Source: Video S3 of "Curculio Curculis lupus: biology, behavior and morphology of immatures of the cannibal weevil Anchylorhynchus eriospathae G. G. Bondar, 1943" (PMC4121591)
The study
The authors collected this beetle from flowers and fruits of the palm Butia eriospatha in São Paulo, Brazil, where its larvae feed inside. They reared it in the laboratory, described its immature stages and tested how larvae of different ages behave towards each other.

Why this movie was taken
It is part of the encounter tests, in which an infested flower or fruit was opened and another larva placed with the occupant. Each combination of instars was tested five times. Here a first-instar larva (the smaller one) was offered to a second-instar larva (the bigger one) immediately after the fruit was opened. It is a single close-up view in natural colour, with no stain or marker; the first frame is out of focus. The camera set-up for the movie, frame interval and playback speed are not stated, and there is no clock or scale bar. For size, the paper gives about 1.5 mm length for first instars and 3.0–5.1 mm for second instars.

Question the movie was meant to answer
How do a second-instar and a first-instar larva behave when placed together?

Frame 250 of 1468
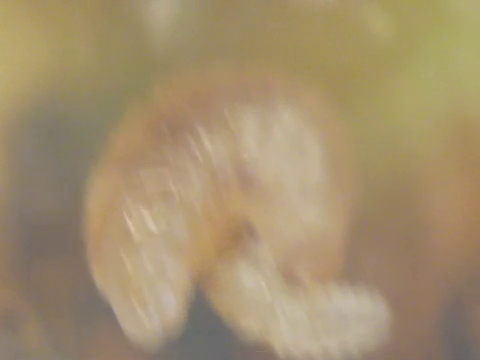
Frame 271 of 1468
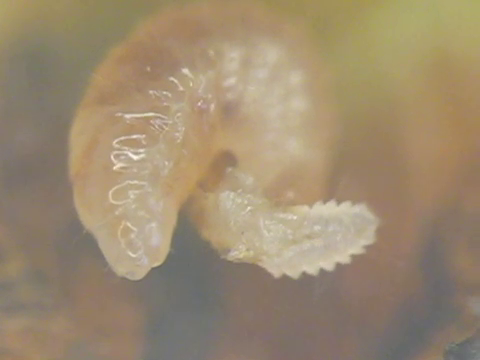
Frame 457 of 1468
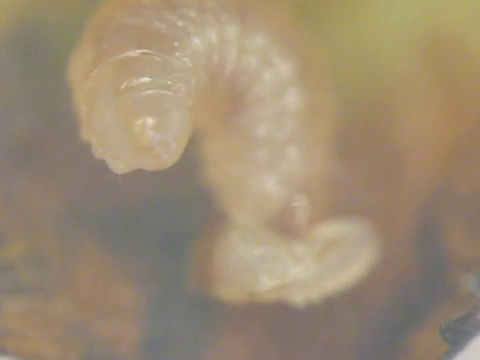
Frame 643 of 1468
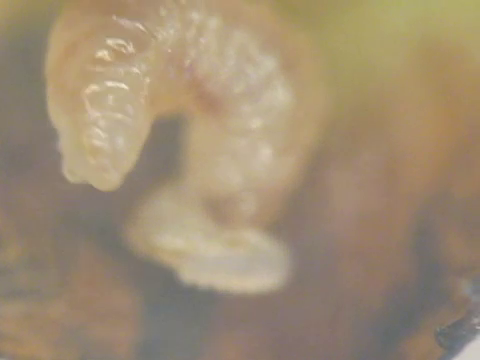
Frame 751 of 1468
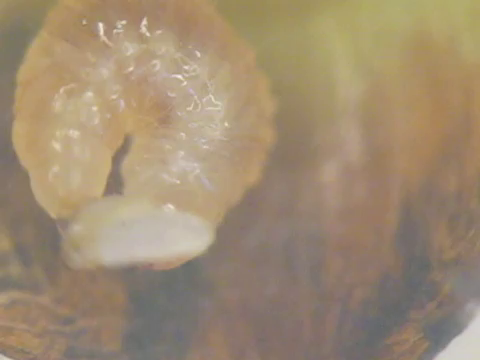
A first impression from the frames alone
The aggressor alternates between two postures in a slow, regular cycle of about 84 frames, with tail and front half working in opposition. Seen: at about 420, 503, 587 and 671 the tail hangs long, the front half is drawn up and the captive is tilted upward. At about 457–462, 545, 629 and 713 the tail is retracted, the front half is stretched and the captive lies low. The still frames are about 42 apart, so roughly four cycles of about 84 frames fit, though a faster cycle could alias to this. The regularity breaks when the curl closes into a ring near 751. Established: soft larvae move by contracting the body wall against enclosed fluid. Inference: this is a stereotyped motor cycle, perhaps crawling peristalsis used while biting, rather than irregular wrestling. It is clearly slower than the early bobbing of about 15 frames, so two motor programmes may act in one attack.

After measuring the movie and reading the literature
Cannibal weevil grub repeatedly rocks while biting
In the one attack filmed, a palm-weevil larva holding a smaller larva in its jaws drew up its tail while swinging its head end and victim down, four measured times at intervals of 72 to 93 movie frames; why it does so is not known.

One second-instar larva, filmed once, holds a smaller larva in its jaws. Until about frame 430 the captive is swung while the attacker's tail stays still. Then the attacker starts rocking: the tail is drawn up as the head half swings down with the captive, and then the body swings back.

The tests the claim needs gave mixed results. Dense sampling removes aliasing. Tail tracking finds four withdrawals, at 457, 538, 631 and 703, 72-93 frames apart, plus a smaller one by eye at 757-769. In 4 of 4 measured strokes the head half and captive turned clockwise, 0-3 frames from the tail, although the fourth was weak. The camera moved 10 px or less vertically while the tail moved 96-146 px. The repeated, coupled movement is therefore real.

Three parts of the proposal do not hold as written. 'Regular' is too strong: interval CV is 13-17%, and movements that only need a recovery time would look this regular 13-54% of the time. 'Peristalsis' failed its test: the four tailward sectors of the curl move in step with no travelling delay, and the two headward sectors could not be judged. The faster second programme rests on weak power near 16 frames.

'Opposition' is better described as rocking: the curl turns largely as a unit, so one end rises while the other falls, and the tail tip also turns toward the lens, which exaggerates its shortening.

What the movement is for is untested. Each tail-down position lies higher than the last (4 of 4 steps, camera-corrected) while the body shifts left. That fits repositioning, but it is not clearly head-first travel. Two later tail withdrawals, at 1333-1345 and 1459-1468, occur beside a victim that lies still. They count against a movement used only to tear prey, and they correct my earlier statement that no later tail stroke is seen; but they are smaller and lack the same rocking. I prefer repositioning or bracing at about 50%, with prey handling the main rival. A free second instar, and one in a close-fitting chamber with and without prey, would decide; neither was filmed. Video S2 did not provide a usable control.

The source passages report attack and consumption without movement detail, and Figs 9 and 10 are a still and a drawing. The nearest opened work is the coupled head and tail of crawling fly larvae; mosquito larvae couple abdomen and head in single strikes. What remains new is a small description of rocking in one biting weevil larva.

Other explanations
1. Prey-handling heave (levering or tearing the victim): about 25%. For: captive turns with the tail in 4 of 4 strokes and strokes are largest while it is held. Against: two later tail withdrawals with the victim not lifted; captive swings at about 300-430 without the tail.
2. Irregular struggling that looks rhythmic: about 15%. For: 3-4 intervals only; random timing with a 45-60 frame minimum gives such regularity 13-54% of the time. Against: 4 of 4 strokes share form and timing; fully random timing gives 0.5-1.4%.
3. Crawling peristalsis as first proposed: about 7%. For: head and tail move together, as in the piston phase of fly crawling. Against: in-step motion, no travelling wave found.
4. Driven by the captive or experimenter: about 3%. No tool seen; captive is much smaller.
5. Camera, focus or sampling artefact: under 1%. Landmark moves 10 px or less vertically against 96-146 px tail drops.

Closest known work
PMC9199175 (opened by passages): nearest. Drosophila crawling; head and tail coupled, contraction wave tail to head, stride 1.07 s. Same: concurrent head and tail movement, repeated. Differs: straight free fly larva, wave present, no prey.
PMC9661258 (opened by passages): mosquito larvae contract front abdominal segments as the head strikes prey; Sabethes mandibles tear prey 'repeatedly, but arrhythmically'. Same: abdomen and head movement coupled in predation. Differs: fast single strike in water, no tail cycle.
PMC4121591 (source, opened by passages): same attack, no motor description.
PMC10409504 (abstract only): crawl frequency set mostly by time between waves.
Left as new: a repeated tail-up, head-down rocking in a biting weevil larva (4 measured strokes, 1 animal). The 8 searches gave no hit describing this.

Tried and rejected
First tail trace jumped to the captive and phase correlation gave implausible camera jumps; replaced.
Tail-side rotation zone unreliable from foreshortening (r=-0.12).
Captive rate has an anti-phase peak at -27 to -30 frames, |r| 0.7-0.8; stroke-by-stroke lags used instead.
A check returned no output; its tests were rerun in checks.
Withdrawn from my first report: that tail movement happens only while prey is held, and that no tail stroke follows later (a check shows two); 'stepping' as shown; faster withdrawal than extension as a rule (true of 2 of 4 strokes).
Peristalsis: wave test came out against it.
Period in seconds: frame rate unknown.

